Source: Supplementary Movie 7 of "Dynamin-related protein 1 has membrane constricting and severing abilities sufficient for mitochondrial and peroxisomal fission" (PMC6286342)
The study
The authors ask what two dynamin-family GTPases, Drp1 and dynamin 2, do in the division of mitochondria and peroxisomes. They use knockout cells and, as here, a cell-free system of purified protein added to preformed lipid tubes.

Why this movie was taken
Most tubes in these preparations settle and stick to defects on a PEG-coated glass coverslip. This one is described as a tube in solution, filmed to check whether surface attachment affects how tubes respond. Purified recombinant human Drp1 (1 µM in these assays) is supplied with GTP (1 mM), at 25 °C. The standard tube lipids are cardiolipin and DOPC with 1 mol% of the fluorescent lipid p-Texas Red DHPE; the exact mix for this movie is not stated. Red is the membrane; no protein channel is shown. Brightness of a thin tube is proportional to its membrane area. Single panel, widefield fluorescence, 168 frames; the printed clock runs from 0.0 to 16.7 s, about 0.1 s per frame. When protein arrives relative to 0 s is not stated. Scale bar 10 µm.

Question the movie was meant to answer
How, if at all, does a membrane tube in solution change over time with Drp1 and GTP, and does its behaviour depend on surface attachment?

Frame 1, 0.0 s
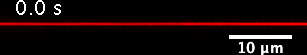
The object is a single membrane nanotube, a bare stand-in for the narrow neck of a dividing mitochondrion. Its bilayer is probably the standard mix of DOPC and cardiolipin, the anionic mitochondrial lipid, with Texas Red lipid reporting membrane area. Drp1 is unlabelled, so its action can be read only through the membrane. From other work, Drp1 binds cardiolipin through its variable domain (B insert) and this promotes its assembly and GTPase activity [PMC4103857]; it forms helical collars around lipid tubes, and GTP-driven contacts between its G domains, followed by hydrolysis, are thought to tighten the collar. Whether that squeezing only narrows a tube or also cuts it is the open question, and glass adhesion, which pins a tube and limits its lateral movement and recoil, could bias the answer. Hence the tube in solution.

At 0.0 s the tube is one continuous cylinder running at least 48 µm across the field. Its membrane signal is smooth, about a quarter stronger toward the right end than in the middle, which could be a slight taper or uneven illumination. The only fine variation is about 2%, noise-like, so no constriction or break is resolved. The tube's real width is blurred by diffraction, so area per length must be judged from brightness. Its straightness suggests that it is held taut between anchors outside the view. Drp1 may already be bound, but no collar has visibly reshaped the membrane.

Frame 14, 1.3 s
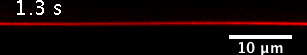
The tube stays intact for the first 1.3 s, and it now shows the freedom expected of a membrane held off the glass. It starts almost straight, then takes on a very shallow bend by 1.3 s, shifting sideways by only about 0.1–0.2 µm over tens of micrometres. A tube stuck along its length could not easily do this, so this stretch is probably free between distant anchors. Thermal motion or slight flow would be enough to cause the bend, with no need for Drp1 to do work.

The membrane signal also becomes modestly weaker by the end, mostly in the middle and the stretch to its left. If real, that would mean less membrane per length, as early Drp1 squeezing would produce, but a free tube drifting slightly out of focus, or bleaching, could look the same. No sharply bounded dim segment or gap has formed, so neither a collar-like constriction nor a cut can be claimed yet.

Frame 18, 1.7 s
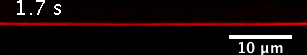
The tube is still whole and still fluctuating as a free, taut membrane, with no sign yet of Drp1 pinching it. The shallow bend seen at 1.3 s flattens within about 0.1 s. By 1.6–1.7 s the tube bows slightly the opposite way, first left of the middle and then nearer the middle. Steady flow would tend to hold a bend in one direction, so this quick reversal points to thermal undulation. A rough estimate fits: a tube under about 10 pN of tension, spanning tens of micrometres in water, should wander by roughly 0.1 µm and relax in about 0.1 s.

The weaker membrane signal now separates into two parts. The dimmer stretch in the middle comes and goes between frames, as expected if the tube is bobbing in and out of focus. Beneath that, the whole tube at 1.7 s is about 12–17% dimmer than at 0.0 s although its line is almost as sharp, so focus alone does not explain it. Bleaching of the lipid dye would dim the tube everywhere at once; diffuse narrowing by Drp1 could too. A local collar would instead give a dim patch that stays in place on the tube and deepens.

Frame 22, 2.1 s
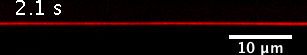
The tube remains one uncut, taut membrane, and its clearest activity is still passive fluctuation. The bow present at 1.7 s flattens by about 1.8 s, and by 2.1 s the middle bends very slightly the other way. That is a second reversal within half a second, again favouring thermal motion over steady flow.

The membrane signal gives two clues. It weakens through the middle and left of the tube at 1.8 s and regains that loss over the next 0.1–0.3 s; a tightening collar would be unlikely to release that much membrane area so fast, so this dip fits bobbing through focus. The slow loss does not reverse: at 2.1 s the line is as sharp as at 0.0 s, yet the tube carries about 15–18% less signal along its length, which points to bleaching or to diffuse narrowing, not focus.

The tube is also no longer perfectly smooth. A faint unevenness of about 3–4%, on a scale of a micrometre or so, now recurs at the same places from frame to frame, so it is not all noise. Short Drp1 assemblies beginning to gather the membrane could do this, but at this depth I only flag it.

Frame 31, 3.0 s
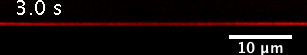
The tube is still continuous and mobile, and Drp1 has not visibly cut it or pinched any one place. Its middle bows slightly one way at 2.2 s, the other way by 2.4–2.6 s, nearly straightens at 2.7–2.8 s, then sags faintly again by 3.0 s, so this stretch still fluctuates as a free membrane.

The membrane signal falls from about 2.7 s and is weakest through the middle and left-middle at 3.0 s, while the far right stays brighter. The loss grades over tens of micrometres without sharp borders, and the dimmer line looks slightly softer rather than thinner. That favours the middle bowing out of focus, since narrowing alone would lower the signal without widening the blur. This dip is deeper and longer than the one at 1.8 s, though, so diffuse early squeezing by many Drp1 assemblies cannot be excluded. Recovery of the signal would argue against it; sharp-edged dim segments would support it.

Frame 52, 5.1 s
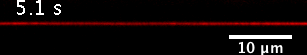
The tube stays whole and free, but its membrane is becoming patchy. By 3.1–3.4 s the middle has regained most of the signal lost in the 3.0 s dip and the line is nearly straight again, so that dip came from the tube leaving focus, not from diffuse Drp1 squeezing. The middle dims and softens again around 4.4 s, while the stretch right of the middle sags by about 0.1 µm at 4.0 s and then flattens, so undulation continues. Under these dips the steady loss goes on: by 5.1 s the signal is roughly 30% below the start. The loss has a similar fraction along the tube, and the background falls as well, so bleaching is the simplest cause.

The more telling change is local. Brighter and dimmer patches a micrometre or so long are now about 5% of the local signal, up from 3–4% at 2.1 s, and they recur at the same places over successive frames, both where the tube is sharp and where it is softer. That persistence is what I asked of a real constriction. Short Drp1 assemblies narrowing the tube and pushing lipid into neighbouring stretches would produce this pattern; the patches are still shallow, probably because diffraction blurs any collar much shorter than half a micrometre.

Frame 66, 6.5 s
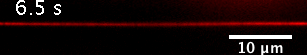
The tube remains one uncut, mobile membrane, and its fine patches pass part of the test set earlier: they last. Their contrast is now about 6%, and the pattern can be followed from frame to frame, sliding slowly toward the left by roughly 0.1–0.3 µm/s. Noise would be redrawn in every frame and would not slide, so these are features of the tube itself, consistent with many short Drp1 assemblies that narrow the membrane beneath them and leave lipid-rich stretches between. Their slow sliding suggests that the tube or its lipid is creeping along its axis.

The broad changes remain focus and motion. The middle softens and dims around 5.8–6.3 s with graded borders, and at 6.5 s the left-middle sags by roughly 0.1 µm.

Broad hazes of lipid signal flash by: beside the left stretch at 5.8 s and the left-middle at 6.1 s, and near the right stretch at 6.5 s, each lasting about 0.1 s. These are probably out-of-focus membrane moving in the solution, and the last may inflate the right side's brightness. Such fast passage hints at some fluid flow, so the tube's motion may not be purely thermal, as I favoured earlier.

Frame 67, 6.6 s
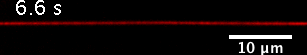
The tube is still whole and free, and in about 0.1 s its middle swings from a slight sag to a slight bow the other way, roughly 0.25 µm, while both ends of the visible stretch barely move. That is another quick reversal of a taut, unpinned membrane, with no sign of a cut.

The haze of lipid signal beside the right stretch vanishes over the same interval, and that stretch dims modestly with it. This supports the haze having inflated its brightness, so the drop should not be read as squeezing. The fine bright and dim patches keep their places along the tube through the swing, as features of the membrane should.

My earlier inference of flow at the tube is uncertain: clearing so broad a haze in 0.1 s would need about 100 µm/s, and crossflow that fast at the tube should bend it by micrometres. The haze may be a distant object, or a brief background change, and thermal undulation remains sufficient.

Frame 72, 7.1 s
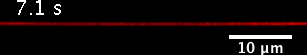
The tube remains one uncut membrane, still carrying the fine pattern of brighter and dimmer patches, now at about 6–7% contrast. At 6.7 s the middle dims and broadens over tens of micrometres, then sharpens and mostly recovers by 7.0–7.1 s. That rapid recovery favours bowing through focus over squeezing, whereas the small patches outlast it in place and so are better candidates for Drp1 action. By 7.1 s the earlier bow has become a very slight sag.

A compact lipid body, probably a vesicle, appears about 1 µm beside the left-middle at 6.9 s and is gone by 7.0 s. A faint haze nearby at 6.8 s suggests that it came from out of focus, and the tube beside it shows no new gap, so it is unlikely to be a piece released by Drp1.

Its fast passage corrects my last note: a micrometre-sized vesicle should diffuse only about 0.3 µm in 0.1 s, so flow near the tube is plausible after all. If that flow runs partly along the viewing axis, it could also drive the focus changes with little visible sideways bending.

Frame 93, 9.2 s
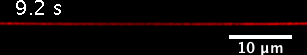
The tube remains one continuous, taut membrane, with no visible cut. Its middle and left-middle leave focus repeatedly, at about 8.1, 8.5 and, most strongly, 9.1 s: the membrane signal falls over roughly 20 µm while the line becomes broader and softer. Each dip reverses within about 0.1–0.2 s. Widening with dimming, then quick reversal, fits the free tube bowing out of focus and back, since squeezing would lower the signal without widening the line. Hazes beside the left stretch at 7.4–7.6 s and a compact lipid body about 1.5 µm from the tube at 7.6 s, gone by 7.7 s, are probably more membrane carried past by flow.

At 9.2 s the whole visible tube snaps into sharp focus, and the pattern built up over the previous seconds shows more clearly. Dim spots now fall some 15–20% below the local signal, with brighter stretches beside them; one such pair lies right of the middle and has been traceable there, drifting slowly, for about two seconds. Better focus sharpens the contrast, but the patches were already growing before it improved. Drp1 narrowing the tube at many short sites and displacing lipid between them is the likely cause, although nothing here reports Drp1 directly.

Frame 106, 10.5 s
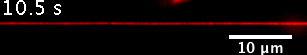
The tube remains one uncut, free membrane, now beaded from end to end on a fine scale. With the line sharp since 9.2 s, dim spots about 15–20% below their surroundings alternate with brighter stretches roughly every 1–3 µm. The dim spot right of the middle is still there through 10.5 s, as are comparable ones in the left-middle, and most move by less than half a micrometre. A pattern this durable and widespread is what many short Drp1 collars would leave, each thinning the membrane beneath it and pushing lipid into the bare stretches between. The true narrowing is probably deeper, because diffraction spreads light from the brighter flanks over it. Tension-driven beading or light damage could also make a tube uneven, so Drp1 is the likely cause, not a proven one.

The broad dimness of the middle at 9.2 s behaves differently: it refills by 9.6 s and returns for only about 0.1 s at 9.8 s, too fast for lipid squeezed out along the tube. The middle also sags by about 0.1 µm at 10.3 s and is flat again by 10.5 s.

Compact lipid bodies pass at 9.7 s, close to the tube, and at 10.5 s, about 3–4 µm away, while a broad haze overlaps the right end. That end's brightening is therefore weak evidence for lipid displaced by Drp1.

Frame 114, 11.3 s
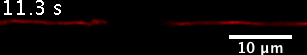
The tube has been severed. It is one taut, continuous membrane at 11.2 s, and by 11.3 s two separate stretches face each other across a gap of about 8–9 µm in the left-middle and middle. If the cut and recoil both fell within this 0.1 s, the ends parted at roughly 80 µm/s or more. Such recoil needs stored tension and little pinning along the tube, and both stretches now look wavy and slack, with the left tip crumpled.

The break comes in a tube that was already beaded. Through 11.2 s fine dim spots, up to about 20% below the local signal, persist along it, several of them within the stretch where the gap opens. No single spot visibly outgrows the others first, so the final squeeze was either shorter than the diffraction limit or faster than 0.1 s, and the exact cut site cannot be read because the ends recoiled. Drp1 fission at one of many short constrictions fits well, but without a protein channel or a no-GTP control, flow or light damage remains possible.

The new dimness of the stretches probably reflects motion and defocus rather than lost lipid. The right tip fades gradually, so the true gap may be smaller; continued separation would confirm the cut.

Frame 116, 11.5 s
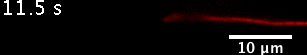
The cut holds: the tube does not reseal, and its two halves now behave very differently. The left stretch, still about 17 µm long in view at 11.3 s, is gone by 11.4 s. Only a faint, diffuse patch of lipid remains near its former tip, about 2 µm off the old axis, and that is gone by 11.5 s. The stretch probably recoiled toward its anchor or swung out of focus; a second cut that freed it is possible but unseen.

The right stretch blurs and dims at 11.4 s, then sharpens and regains signal by 11.5 s with a hooked, wavy free end. That supports my reading of its dimness as motion and defocus rather than lost lipid. Its tip has moved less than about 1 µm, so the earlier gap estimate was reasonable, and fast recoil on this side has stopped, probably because tension was released. Whether Drp1 made the cut remains unproven.

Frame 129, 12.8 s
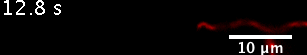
The severed right-hand tube is losing extension: its free end stays within about 1 µm of its 11.5 s place until 12.3 s, then draws back about 4–5 µm toward the remaining anchor, some 3 µm of it in the last 0.2 s. A delay of nearly a second after the cut does not look like simple elastic recoil, which had already run its course. The tube waves gently at first, looks fairly straight at 12.4–12.6 s, then buckles by 12.8 s into waves roughly 1 µm high with a hooked tip.

Cut at one end, it has lost the tension that kept it taut, so thermal forces and flow can now fold it. The visible waves shorten it by only about 1 µm, so the rest is probably bending through focus, drag by flow, or lipid draining into a reservoir at the anchor.

The dim stretch behind the tip comes and goes with graded borders, so it is probably defocus, not a second Drp1 cut. The lipid bodies that appear beside the tube at 12.2–12.3 s and 12.7–12.8 s are probably drifting vesicles, as no matching piece is seen leaving the tube.

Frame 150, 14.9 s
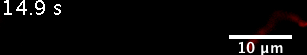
The severed tube is now a slack tether, anchored at one end and free to fold in any direction. At 12.9 s it collapses into a few compact bright spots spanning only about 9 µm, then by 13.1–13.2 s it is stretched out again as a sharp, gently wavy line with about 20 µm in view. Regaining some 10 µm within 0.2–0.3 s is far too fast for lipid to return from a reservoir, so the shortening was folding and turning along the viewing axis, probably driven by flow. The stretch behind the tip is also filled again at 13.2 s, arguing against a second cut there.

The tube then folds or swings away once more, breaking into separate in-focus spots at 13.6 s and leaving faint, broad membrane signal by 13.8 s. The compact bright end at 14.2 s is probably a segment turned along the viewing axis, not a Drp1-made bulge. By 14.9 s the tube arches, with its far part about 4 µm off the old axis. Only about 12–13 µm is visible, but defocus could hide the rest, so neither lasting shortening nor another cut is shown.

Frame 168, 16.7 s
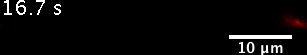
The severed tube keeps folding and swinging as a slack tether, and the cut has not resealed by the last frame. Its arch at 14.9 s fades and spreads into a broad patch by 15.5 s. Membrane signal almost vanishes at 16.1 s, then returns near the right-hand anchor side, with a sharp core inside a soft haze by 16.7 s. That return argues against a second cut having released this piece. Only about 4–5 µm is now visible, so coiling or retraction toward the anchor is possible, but defocus hides the true length. Faint lipid signal at the far left edge, near the old axis, may be the other stump, which would favour recoil toward its anchor.

Overall, a mobile tube grew a fine, lasting pattern of dim and bright patches over about ten seconds and was then severed once, so attachment along its length was needed neither for the patterning nor for breakage. Many short Drp1 constrictions followed by fission at one of them is the likely reading, but without a protein channel or no-Drp1 and no-GTP controls, this movie alone cannot prove it.

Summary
The system is a lipid nanotube, a stand-in for a mitochondrial neck, supplied with Drp1 and GTP. From other work, Drp1 forms helical collars on such tubes, and GTP hydrolysis is thought to tighten them. From 0.0 to 11.2 s the tube stays continuous and taut while undulating sideways by about 0.1 µm and bobbing through focus; these broad dips reverse within a fraction of a second. Two slower changes lie beneath them. The whole tube loses about 36% of its signal, by a similar fraction along its length, most simply by bleaching. And a fine pattern of dim and bright patches, roughly 1–3 µm apart, emerges from a smooth tube: its frame-to-frame persistent contrast rises from about 1.5% in the first second to about 8% at 9–11 s, with dim spots reaching about 20% below the local signal. The patches last for seconds and slide slowly along the tube, so they are membrane features, probably short constrictions. Between 11.2 and 11.3 s the tube is severed, leaving a gap of about 8–9 µm between wavy, slack ends. The left stretch is gone by 11.4 s. The right one folds to about 9 µm in view at 12.9 s, springs back to about 20 µm by 13.2 s, then shows only 4–5 µm near its anchor side at 16.7 s, without resealing.

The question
Largely answered. A mobile tube, apparently free along its visible length, first becomes unevenly narrowed and is then cut once, abruptly, without resealing through 16.7 s. Attachment along the tube is therefore not required for severing, although distant anchors probably supplied tension. The paper's companion movie of many tubes with Drp1 and GTP, described as undergoing fission, shows a similar sequence: tubes that stay in place become beaded over tens of seconds and are then cut, while tubes marked as thick stay whole. The route therefore looks alike with and without attachment. Timing and efficiency cannot be compared, because this is one tube and the moment of Drp1 arrival is not given. Drp1-driven fission is the likely reading, but with no protein channel and no no-Drp1 or no-GTP control, the movie does not prove it.

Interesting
First, the cut comes from a tube that is finely beaded along its whole length, not from one conspicuous neck. Many short Drp1 assemblies may each narrow the tube and displace lipid next door, with one going to completion. Confidence is high that the pattern is real, moderate that Drp1 causes it. Test with labelled Drp1, asking whether dim spots coincide with protein, against no-protein and no-GTP tubes under the same illumination.

Second, the ends separate by 8–9 µm within about 0.1 s, then go slack. Stored tension probably helps complete the cut and prevent resealing. Confidence is high for tension release, low for its role in fission. Test by pulling tubes with optical tweezers at set forces and measuring fission time with Drp1 and GTP.

Third, the severed tether folds up and re-extends by some 10 µm within 0.2–0.3 s, so it stays flexible. A continuous rigid Drp1 coat seems unlikely; coverage may be sparse, as the gaps between dim spots suggest, or collars may disassemble after fission. Confidence is low to moderate. Test by imaging labelled Drp1 through the cut and comparing tube stiffness with a non-hydrolysable GTP analogue.

